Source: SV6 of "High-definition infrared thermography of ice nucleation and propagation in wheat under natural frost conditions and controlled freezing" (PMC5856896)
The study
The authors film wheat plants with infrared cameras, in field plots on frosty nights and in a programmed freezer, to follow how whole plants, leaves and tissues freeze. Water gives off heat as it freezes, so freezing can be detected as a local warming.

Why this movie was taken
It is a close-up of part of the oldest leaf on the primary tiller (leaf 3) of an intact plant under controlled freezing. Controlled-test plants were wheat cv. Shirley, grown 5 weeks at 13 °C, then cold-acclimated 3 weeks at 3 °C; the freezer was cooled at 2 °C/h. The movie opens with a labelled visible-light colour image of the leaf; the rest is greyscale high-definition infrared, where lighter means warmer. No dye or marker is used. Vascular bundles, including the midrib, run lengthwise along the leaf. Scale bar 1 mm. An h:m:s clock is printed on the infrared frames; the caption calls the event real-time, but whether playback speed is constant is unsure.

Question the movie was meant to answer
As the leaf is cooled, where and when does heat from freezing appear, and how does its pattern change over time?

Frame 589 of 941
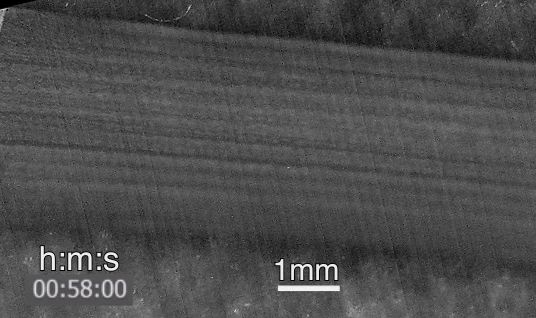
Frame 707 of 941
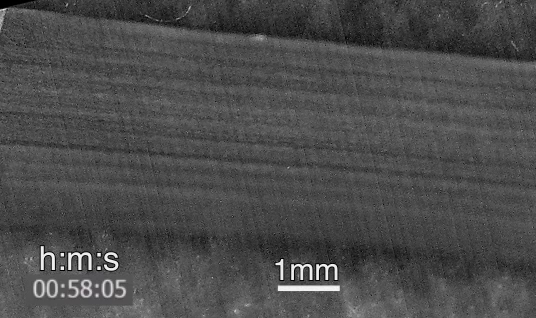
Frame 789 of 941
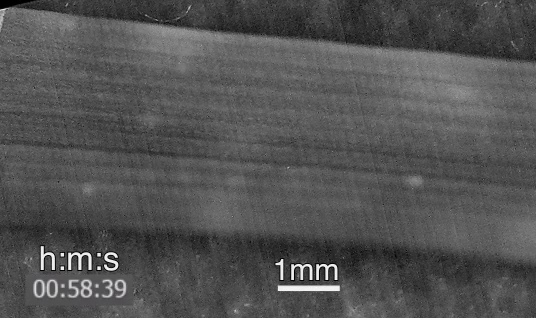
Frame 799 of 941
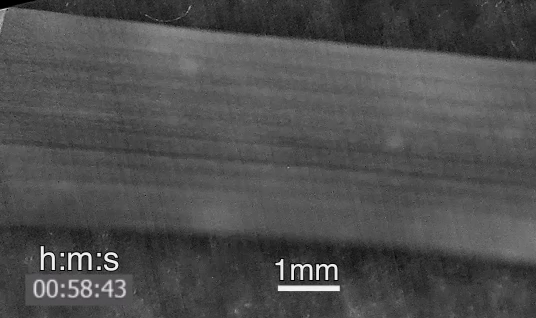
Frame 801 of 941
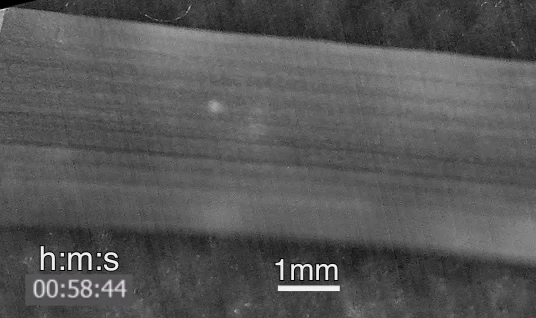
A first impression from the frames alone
A separate, beaded, two-way freezing front along one leaf margin 16 seconds after the veins. Seen: long after all vein fronts passed, the extreme upper margin warms from inside the view and runs both ways as bright beads, at roughly 3 to 4 mm/s by the notes' estimate, well below the vein speed. The lower margin shows no equivalent. Established: a front can travel only through connected supercooled water. Inference: the margin may hold a water file separate from the outermost vein, such as marginal cells or a fine bundle, or a film of surface moisture at the edge. Beading suggests successive compartments or droplets. The background describes freezing in vascular bundles, not a marginal path of its own.

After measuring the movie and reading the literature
One leaf edge freezes separately after the veins
In the one wheat leaf filmed close up, a thin strip along one of its two edges warmed, as freezing water does, about 16 seconds after the visible veins had frozen, in a wave that ran both ways at roughly 3 to 5 mm per second.

This rests on one event, on one of two margins, of one leaf. The tests that would settle its cause (a dried or coated edge, sections of the margin, more leaves) could not be run.

When a wheat leaf freezes, ice first races along the veins; later the whole blade freezes. Between these steps the authors describe random flashes of single cells. In this movie something else also happens. About 16 seconds after the vein fronts, a thin line of heat appears on the upper edge of the leaf, starting inside the view and running both ways across almost the whole field.

The event is far above noise: 95 grey levels against a scatter of 1.7, in the real-time part of the movie. It moves at 4.6 mm/s to the right and 2.5-3.7 mm/s to the left, against 14-24 mm/s for the vein fronts. The two outermost visible vein lines, 0.2-0.4 mm inward, had already frozen, whereas the edge had only warmed slowly. So water at the edge was probably left liquid by the vein wave and froze from its own start. The start is weak near x 165-190 and bright near x 225; one start or two close ones cannot be told apart.

Several measurements limit the claim. The beads are irregular, fade without a lasting pattern and partly follow frame timing. The lower edge has no such front, but it is out of focus and has small flashes of its own. Later flashes on the frozen margin looked like a sign of two separate waters, but an interior spot flashed twice too, so I do not rely on them.

What holds the water is untested. Separate droplets are unlikely, since published droplet-to-droplet freezing moves at micrometres per second. A continuous path is needed: marginal tissue or an invisible film. No water is seen, which leans towards tissue; but the heat reaches about 1-3 px beyond the leaf edge, within a blur of 4.6 px, so a film stays a serious rival.

The source text read, captions and Figs 7-11 do not show a margin front. The nearest results are two-way freezing within bundles and random cell freezing in the same paper, and a diffuse second freezing in potato. I found no report of a delayed margin front, but the search covered only open papers, mostly by keyword. The other movies cannot resolve an edge.

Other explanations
1. Continuous film of surface or guttation water along the edge, about 35%. For: speed fits, no anatomy needed, one-sidedness is natural, heat slightly beyond the edge. Against: nothing wet visible, but a thin film is below resolution and the colour picture was taken at another moment. Not excluded.
2. A burst of the paper's 'firefly' freezing passing along edge cells, about 10%. For: flashes at both margins before and after. Against: those are isolated and brief; this is a connected front with sustained heat.
3. Separate condensate droplets freezing in turn, under 5%: published inter-droplet waves run at about 0.9-9.4 micrometres/s on test surfaces, hundreds of times slower.
4. Delayed freezing of a visible vein: excluded for the two outermost lines, frozen at frames 221-237. An unseen finer bundle is counted under tissue.
5. Display, splice, motion or conduction artefact, under 2%: offset corrected, no loop found.

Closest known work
Nearest, opened: PMC5856896 (source). Same: vein wave, two-way freezing inside bundles, random single-cell freezing between stages, whole-leaf stage 2. Left as new: one delayed, connected, two-way front along one margin of one leaf. PMC6914373 (opened by keyword): potato, xylem ice wave then a later diffuse freezing with no distinct start; same idea of later freezing water, but not a line and not at a margin. PMC8137482 (opened by keyword): wheat freezing order; no match for margin or firefly. PMC3755279 (opened by keyword): droplet freezing begins at surface edges, about 1-9 micrometres/s; not a leaf, far slower. PMC8990518 (opened by keyword): dendritic ice growth, context only. PMC7498026 (not opened): hydathodes at grass leaf tips. Hacker and Neuner 2007 is discussed in the source, not opened.

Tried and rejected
Regular beading: no period, weak persistence, some steps are frame timing. Placing the heat inside or outside the edge: not decidable at this blur. Later flashes as proof of two water compartments: withdrawn, since an interior site also flashed twice. Looped footage: none found. A matching lower-margin front: detections at frames 763-775 were gradual warming and brightness offsets in the time-lapse. Replication: SV5 and SV7 cannot resolve an edge. Late freezing of the visible outermost veins: they froze in stage 1.

